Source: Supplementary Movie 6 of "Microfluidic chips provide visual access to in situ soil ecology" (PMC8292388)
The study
The authors bury transparent microfluidic chips (silicone PDMS on glass, pore space about 7 µm high, open on one side) in soil, or incubate them with soil in the laboratory, and film the soil organisms and minerals that enter.

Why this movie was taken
It is one of the example recordings of fungal hyphae and other organisms sharing the chip's pores. The chip was initially filled with malt medium and buried 10 cm deep in a deciduous grove in Lund, Sweden, for about two months (experiment 1). Right: bright-field microscopy, unstained, of a rectangular pore with a nematode in it; scale bar 20 µm. Left: a false-colour drawing of part of the same view, with a key: chip grey (c), water light blue (w), hyphae orange (h), microfauna green (m). The colours are drawn, not fluorescence. A printed title runs across the top. The paper describes its videos as real-time; no clock is printed, and frame interval and duration are not given.

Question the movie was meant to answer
How does the nematode behave in this pore, and how do its position and movement relate to the hyphae and the pore's openings?

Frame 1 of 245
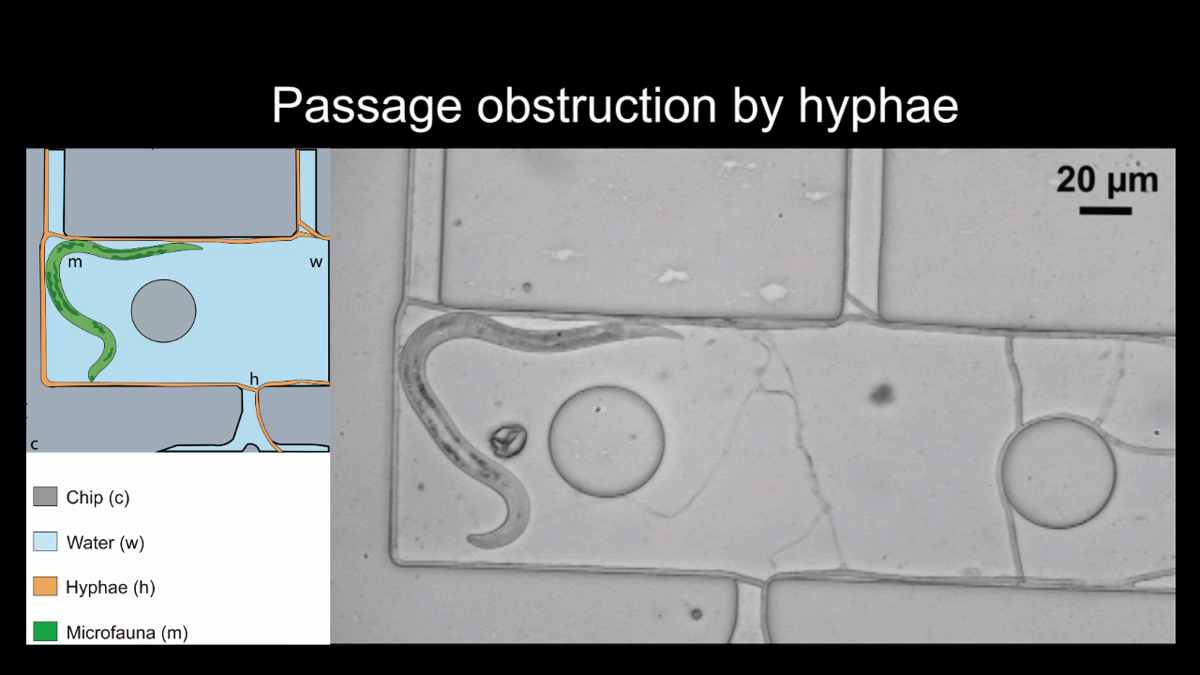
The system is a soil pore in miniature, shared by a small nematode and a fungal network. A nematode has only longitudinal body-wall muscles; contracting them on alternate sides against pressurised fluid and an elastic cuticle sends bends along the body, and pushing those bends against surfaces produces thrust. In a pore about 7 µm high, this worm, roughly 10–12 µm wide, is probably slightly flattened between floor and ceiling, so walls, pillars and hyphae can act as both footholds and barriers.

The fungus grows by tip extension and leaves stiff, chitin-walled tubes behind. Here hyphae line the walls, span the pore beyond the first pillar and cross the mouths of the side channels. The movie probes whether such filaments restrict the worm's passage, as its title proposes.

The worm now lies in an S-shaped bend in the closed end of the pore, its back pressed into the corner beside a hypha-crossed opening. The blunt, clear end near the lower wall is probably the head with its pharynx; dark granules mark the intestine, and the tapered end along the upper wall is probably the tail. Its intact, smoothly curved body suggests a living animal, but one frame cannot show movement or entrapment. The round body beside it may be a spore or cyst.

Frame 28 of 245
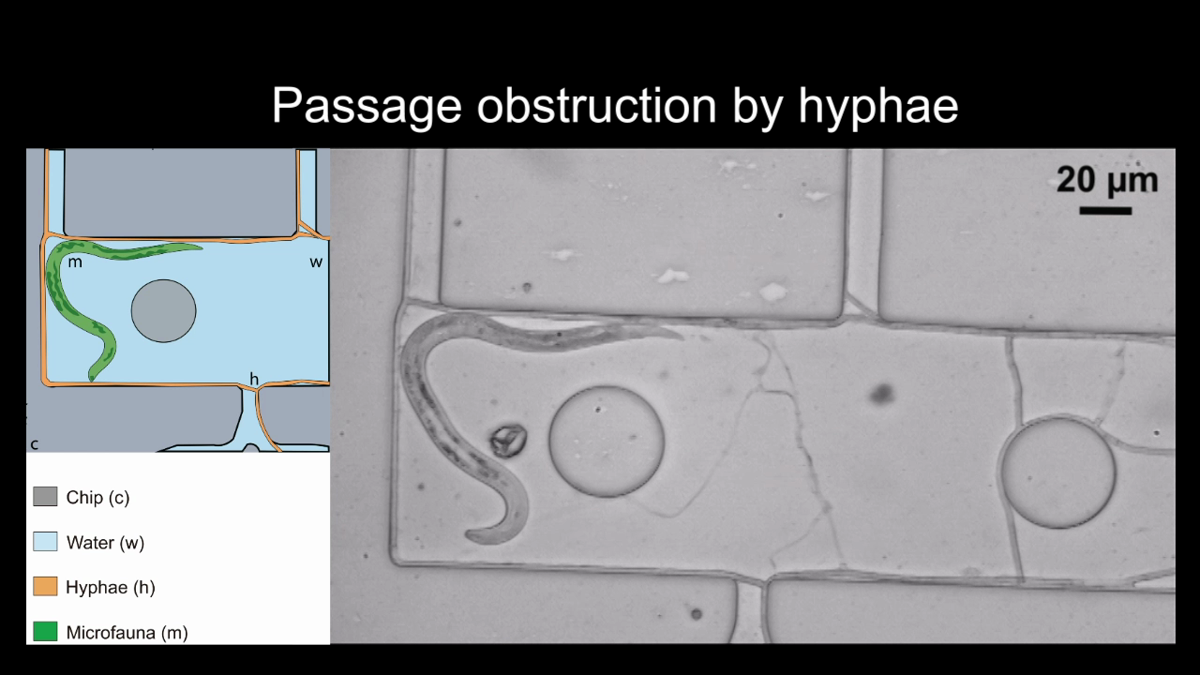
The nematode is bending slowly at both its head and its trunk. The blunt end tightens its hook, and its tip lifts about a micron away from the lower wall, gradually rather than as a flicker. Behind it the front half of the trunk also shifts, by roughly half a micron toward the closed-end wall, and the intestinal granules ride along with the body wall. The tail half stays put, which argues against drift or flow carrying the worm and supports the earlier guess that it is alive.

Probably the muscles on the inner side of the hook are shortening while the opposite side relaxes, with a weaker change of tone in the trunk. In *C. elegans*, head muscles have partly separate nerve control, so the head can probe more strongly than the trunk; this may be similar, and it fits the blunt end being the head. Without a wave travelling down the whole body, there is no net thrust.

The head is probing open water and has not reached a hypha or an opening, so this slowness does not yet show obstruction.

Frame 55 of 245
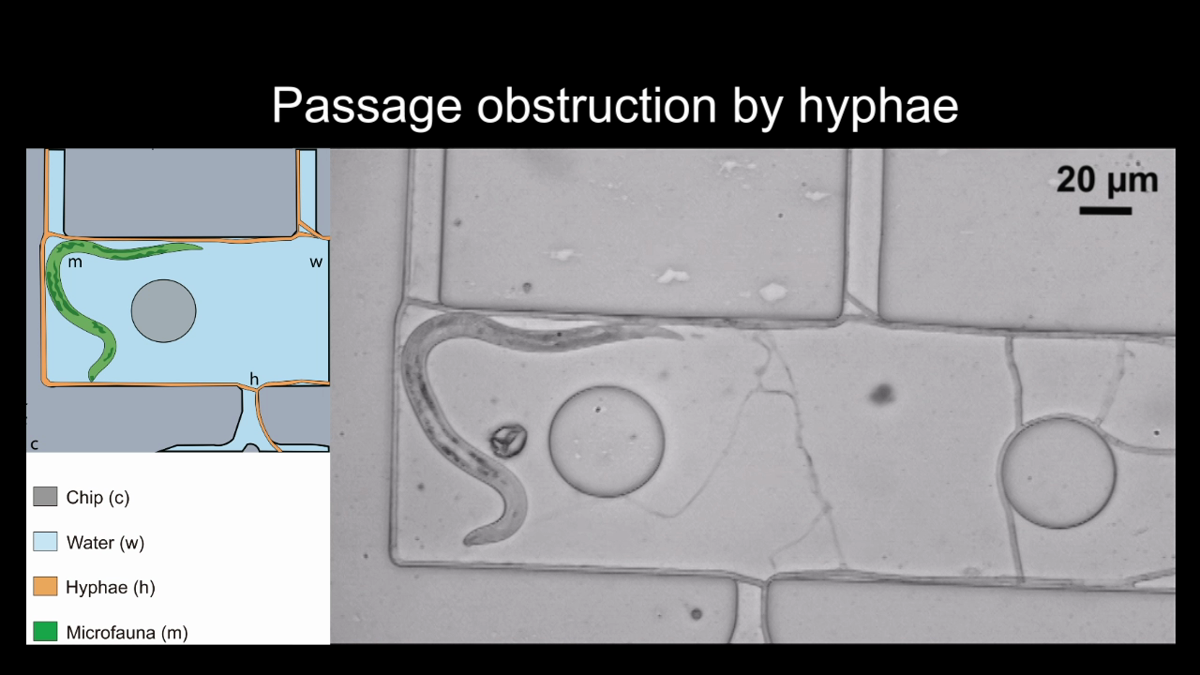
The nematode is undoing the head bend it held before: the hook loosens and the tip swings about 3 µm back toward the lower wall. The head first holds nearly still, then straightens gradually, moving most clearly toward the end of the interval. Meanwhile the front of the trunk keeps creeping by just under a micron toward the closed-end wall, granules and all, while the rear half and tail stay in place.

Probably the muscles on the inner side of the hook are relaxing, letting internal pressure and the elastic cuticle straighten the body; active shortening on the opposite side could help, and the frames cannot separate the two. Because the trunk moves one way steadily while the head flexes and then extends, the two regions seem to follow different commands, which strengthens the case for a live animal rather than a drifting one.

The tip still stops short of the wall, and no bend sweeps along the whole body, so the worm gains no ground. It has not yet pushed against a hypha, so obstruction remains untested here.

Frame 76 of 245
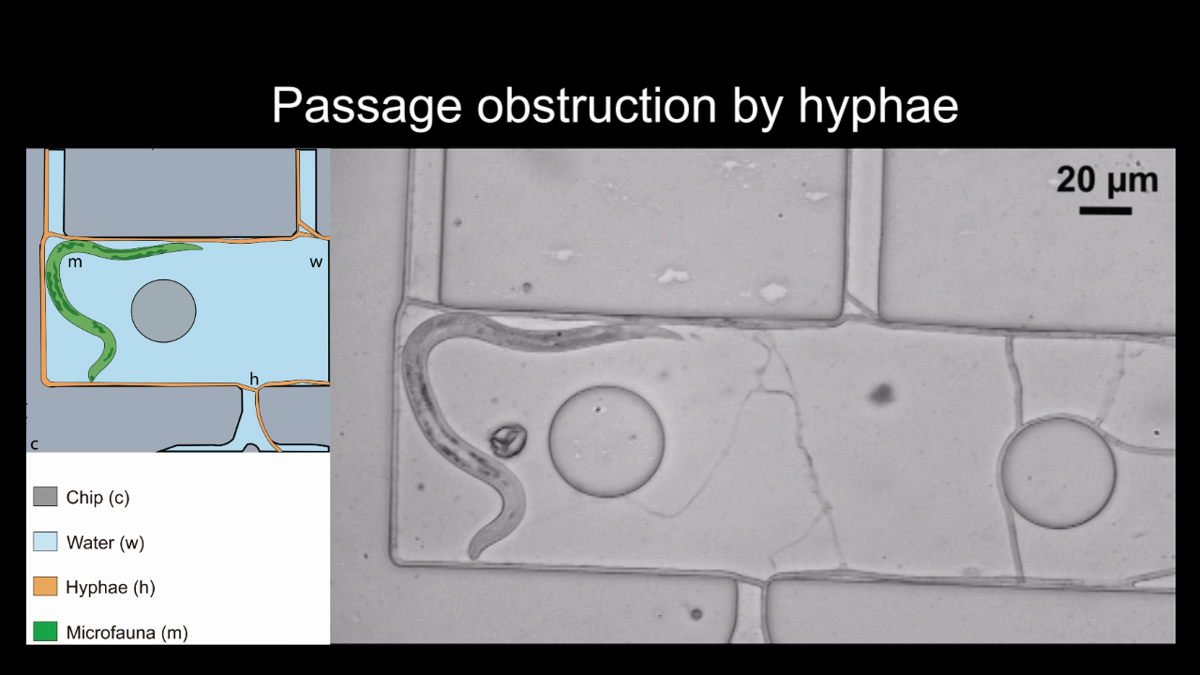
The nematode swings its head on toward the lower wall and now brings its tip almost there, about 7 µm from where it was. The movement comes in steps: the hook opens a little, nearly stops, then opens abruptly late in the interval. A purely elastic recoil should slow smoothly as it nears rest, so this restart points to a new change in muscle activity. The tip also begins to curve the opposite way from the neck while still in open water; relaxation alone would tend to straighten it, so contraction on the opposite side is the likelier cause.

The apex of the neck bend moves back along the body, from about 23 to 29 µm behind the tip, while the front of the trunk creeps another half micron or so toward the closed-end wall and the rear half holds still. This resembles the start of an undulation that is not passed to the tail, so the worm reorients without crawling.

A few microns of water are left, with no clear contact. The drawing marks this wall as lined by a hypha, so the head may soon touch fungus or chip, but a hypha has not yet visibly blocked a forward push.

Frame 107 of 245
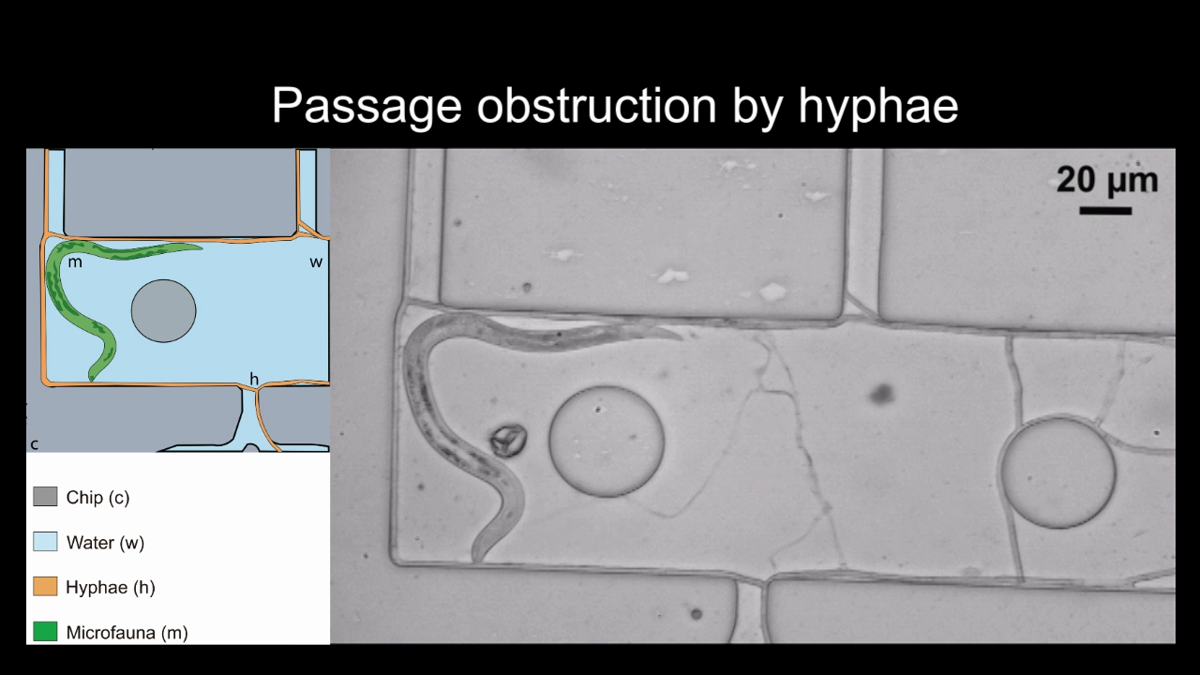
The nematode brings its head tip up to the lower wall and then holds it there. The last couple of microns are covered within the first few frames of the interval, and for the rest the tip stays at the wall, with no clear gap left at this resolution. The body behind it does not stop: the neck leans by about half a micron toward the closed end, and the front of the trunk and its shoulder continue their slow shift by a similar amount, while the tail half stays still.

In *C. elegans*, touching the nose can trigger reversal and suppress side-to-side head foraging (PMC3145979). This worm does not back up, so the contact is probably too gentle to provoke escape, or the animal is sluggish; the end of the head sweep could be either touch suppression or the wall simply stopping it.

The worm shows no sign of pushing hard: the neck does not buckle and the hyphal lining does not visibly yield. The head has apparently met a hypha-lined surface, but a solid chip wall lies behind it, so this contact alone cannot show that hyphae block passage.

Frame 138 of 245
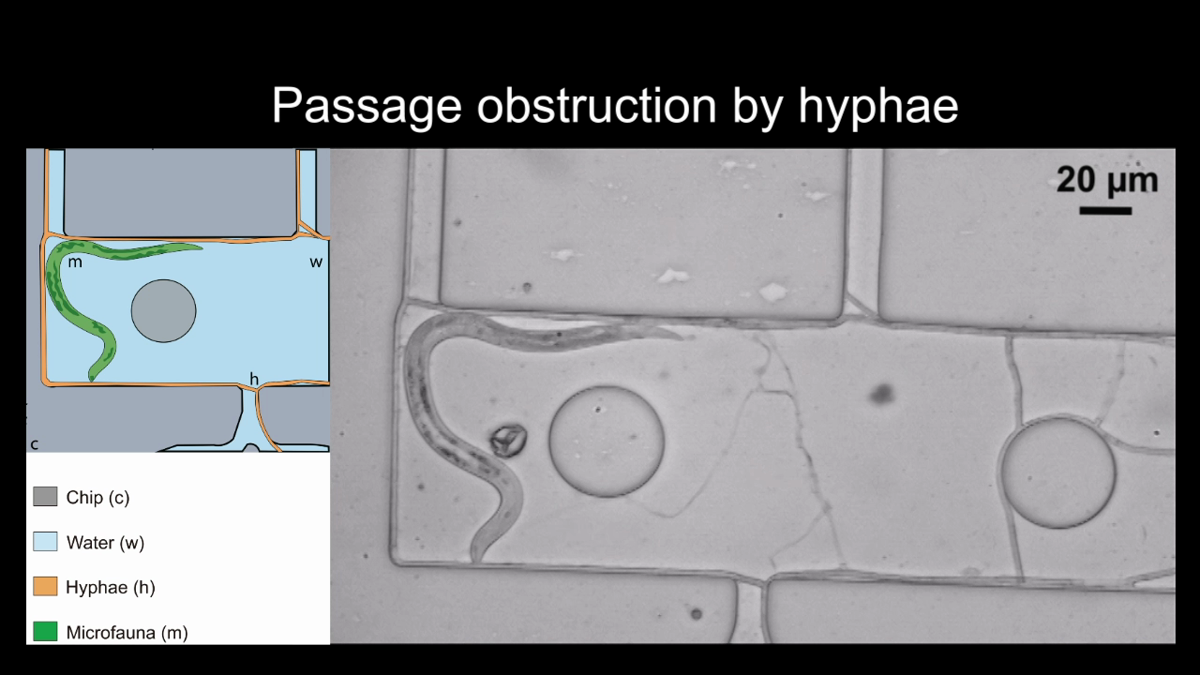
The nematode keeps its head tip against the lower wall while the body behind it goes on bending very slowly. The head and neck shift by about half to one micron toward the closed end, the trunk behind them drifts the same way by about half a micron, and the shoulder moves by a little under half a micron the other way, away from the end wall. Opposite movements in neighbouring stretches mean the trunk is redistributing its curve, not sliding as a whole; the tail half stays put.

The contact has brought on neither withdrawal nor a stronger push. Steady, slightly changing muscle tone on one side of the body would produce such a creep, while slow relaxation of a body braced by floor, ceiling and walls could look similar. The quiet posture fits a sluggish animal, but a worm that has stopped sweeping its head after meeting a barrier could look the same.

The hyphae beside it neither bend nor visibly grow, so there is no sign of the worm loading them. Without an attempt to crawl, this behaviour is compatible with confinement but does not demonstrate that hyphae cause it.

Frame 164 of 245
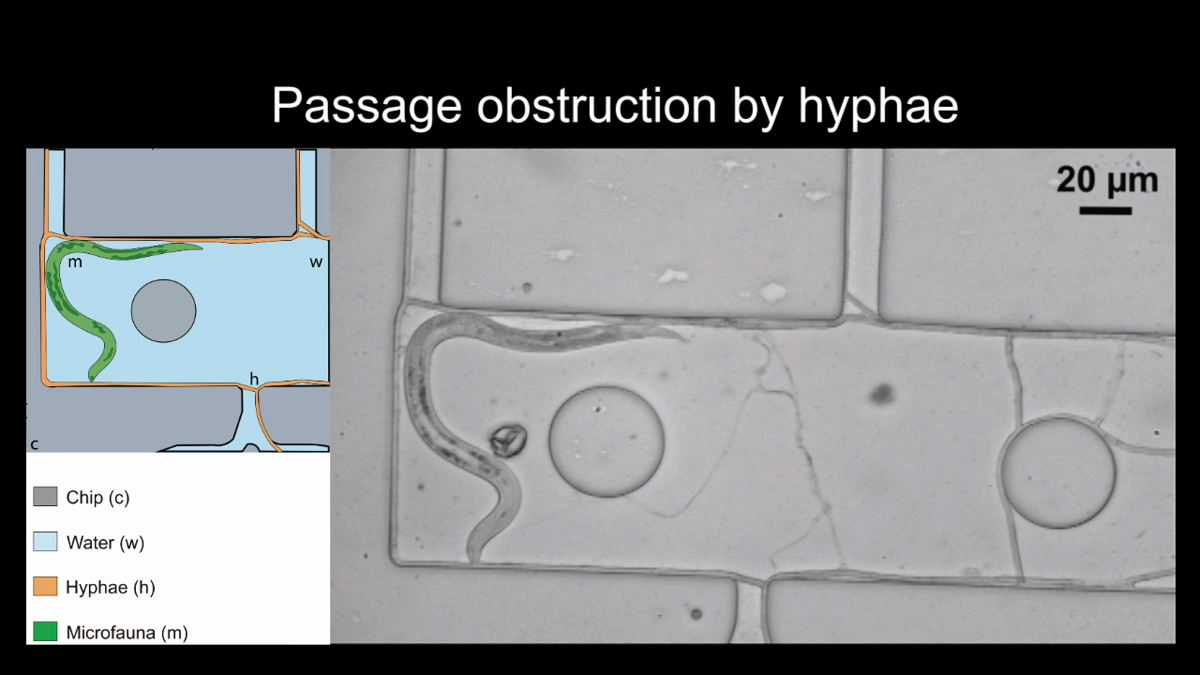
The nematode leans its head and neck toward the closed end of the pore, about 1.5 µm just behind the tip and about 0.7 µm at the neck bend, in its clearest movement since the tip met the wall. The tip itself creeps nearly a micron along the wall in the same direction, so the contact acts as a loose, slipping pivot. The shift is gradual, without a distinct stroke. It probably reflects a change in muscle tone on one side of the neck; slow relaxation of the cuticle could contribute.

The trunk takes part: the stretch behind the neck shifts about half a micron toward the end wall while the shoulder shifts away from it, so the curve sharpens in two places. The flank where the intestine begins now all but touches the round body beside it, which does not move, so any push there is weak.

The tail half stays still and no bend runs the length of the body, so the worm gains no ground. The contact has prompted no backing up, and the hyphae crossing the pore beyond the pillar remain out of the head's reach and unloaded, so this interval does not test whether the fungus blocks it.

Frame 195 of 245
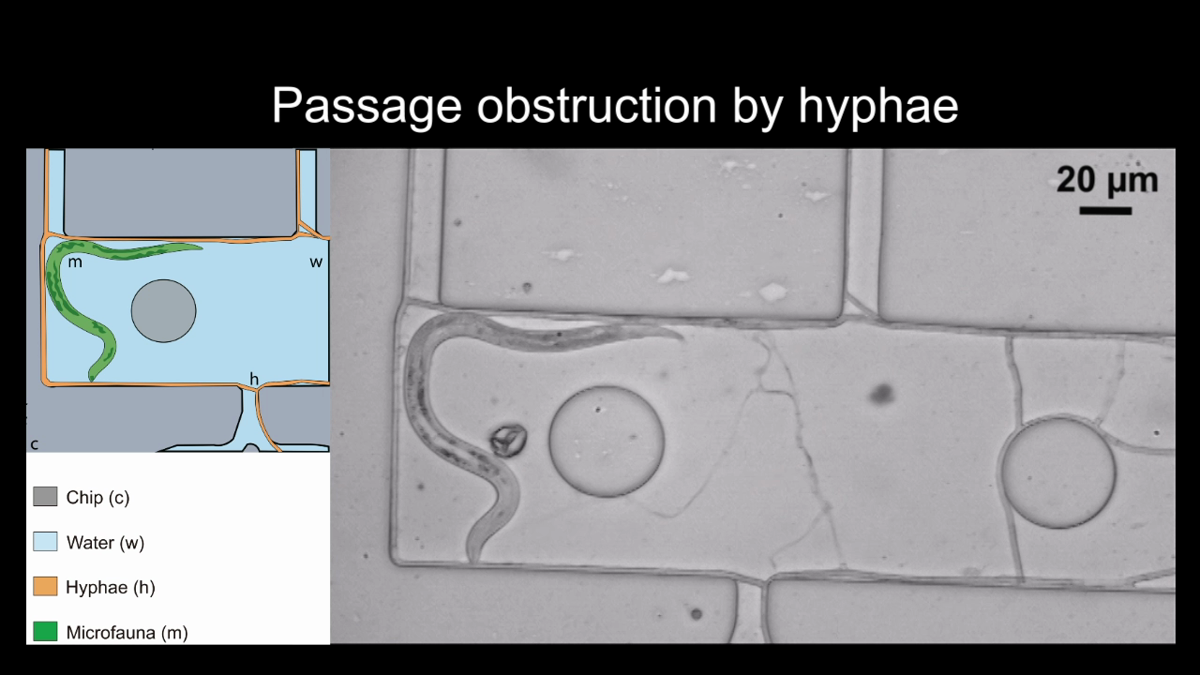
The nematode continues its slow bend, and the trunk now moves more than it did. The neck leans a further micron or less toward the closed end, the middle of the front trunk shifts nearly a micron the same way, and the shoulder draws away from the end wall. The long trunk curve is becoming two tighter bends with a straighter stretch between them, one about 80 µm behind the head tip and one near 118 µm. Intestinal granules travel with the body wall, giving no sign of internal churning from strong contractions. The tip creeps by up to another micron along the wall early on and then stays.

Because both bends tighten in place and the tail stays fixed, this is a change of posture rather than locomotion.

The worm's orientation also matters. Its head faces the closed end's lower wall, while its tail points toward the open pore, with the nearest crossing hyphae roughly 30 µm beyond the tail tip. To leave along the pore it would have to back up or turn around, and it attempts neither. The hyphae lie across that route, but the worm does not test them here, so obstruction remains a possibility rather than something shown.

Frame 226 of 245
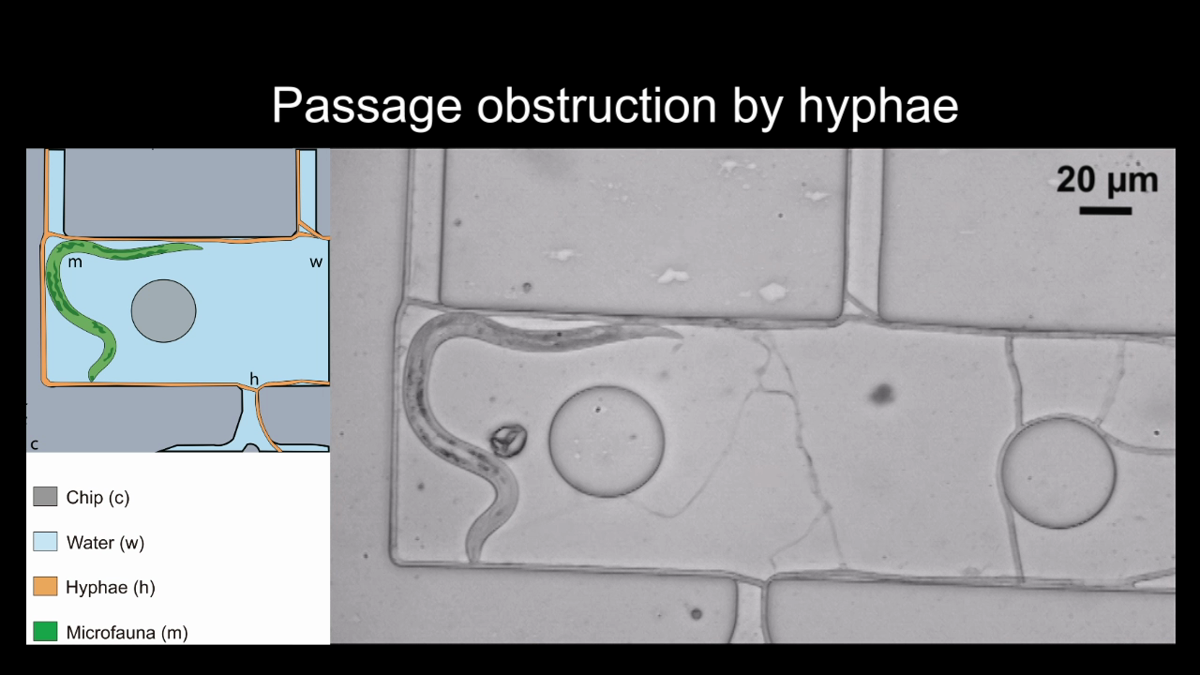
The nematode is still changing posture, but more slowly: the neck and the front of the trunk each shift by about half a micron or a little more toward the closed end, the shoulder less than that, while the tip holds its place on the wall and the tail half stays still. The two trunk bends have nearly reached a settled shape. The worm has therefore been moving gently ever since its head touched the wall, without a stroke, a reversal or any travel.

Such gentle, local bending favours a low-activity state over a struggle to escape, since a worm working against a barrier would be expected to send repeated bends along its body or reverse. In *C. elegans*, awake animals can spend long periods in quiet wakefulness dominated by bends that go nowhere (PMC3699835), and quiescence accompanies moulting or can follow feeding, stress or low oxygen; which, if any, applies here is unknown. Pharyngeal pumping could help narrow it down, but none can be made out in the clear head region.

The hyphae neither bend nor visibly lengthen. They remain a possible obstacle along the way out, but one the worm is not testing.

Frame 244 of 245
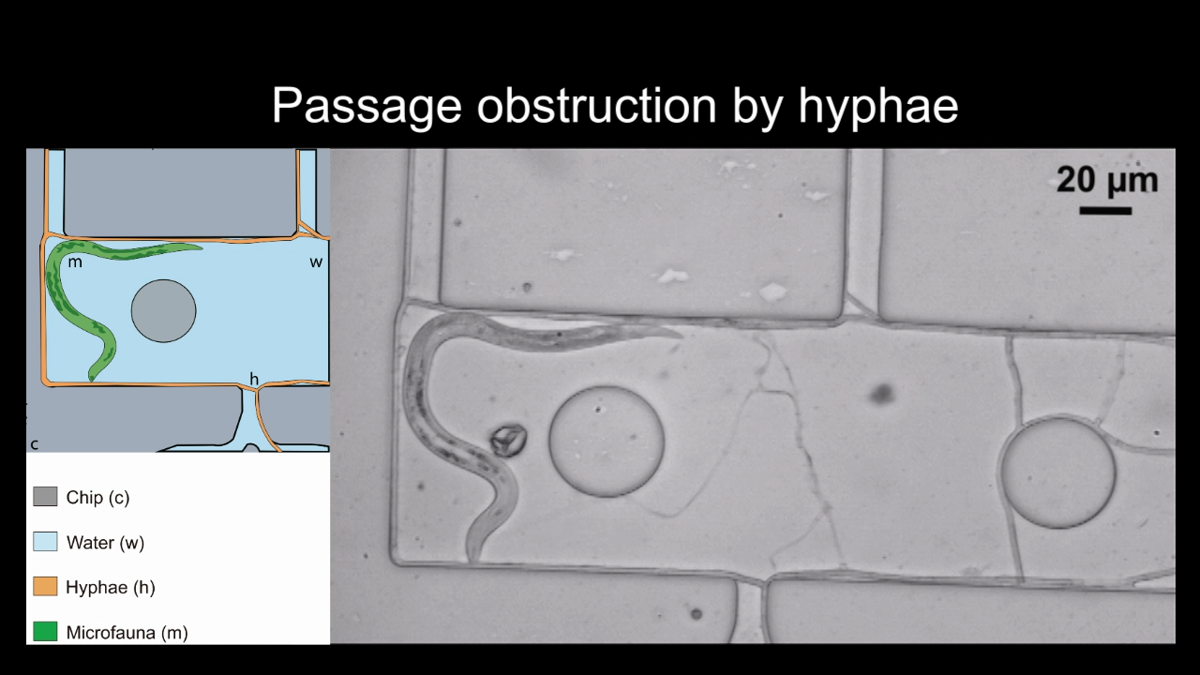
The nematode's slow bending now fades almost to rest: neck and trunk shift by only about 0.1–0.3 µm, close to the limit of detection, and the head tip stays on the lower wall. The worm ends with its front half in tighter bends than it began with and its tail half where it was, so it gained no ground; no wave ran the length of the body and no reversal followed.

The hyphae's possible effect is therefore a matter of geometry here. The side channels are about 14–15 µm from wall to wall, and a hypha lining one side takes up part of that, while the worm is about 10 µm wide. A hypha across a mouth would leave little clearance unless it yielded or the worm squeezed past. The worm's back lies beside one such mouth, but its head never probes it. Along the pore, thinner hyphae cross the route behind its tail.

The layout makes obstruction plausible, and the title may draw on observations outside this clip. The movie itself shows a living, slow-moving worm in a hypha-lined pore, not a failed attempt to pass; quiescence, poor condition and confinement remain unseparated.

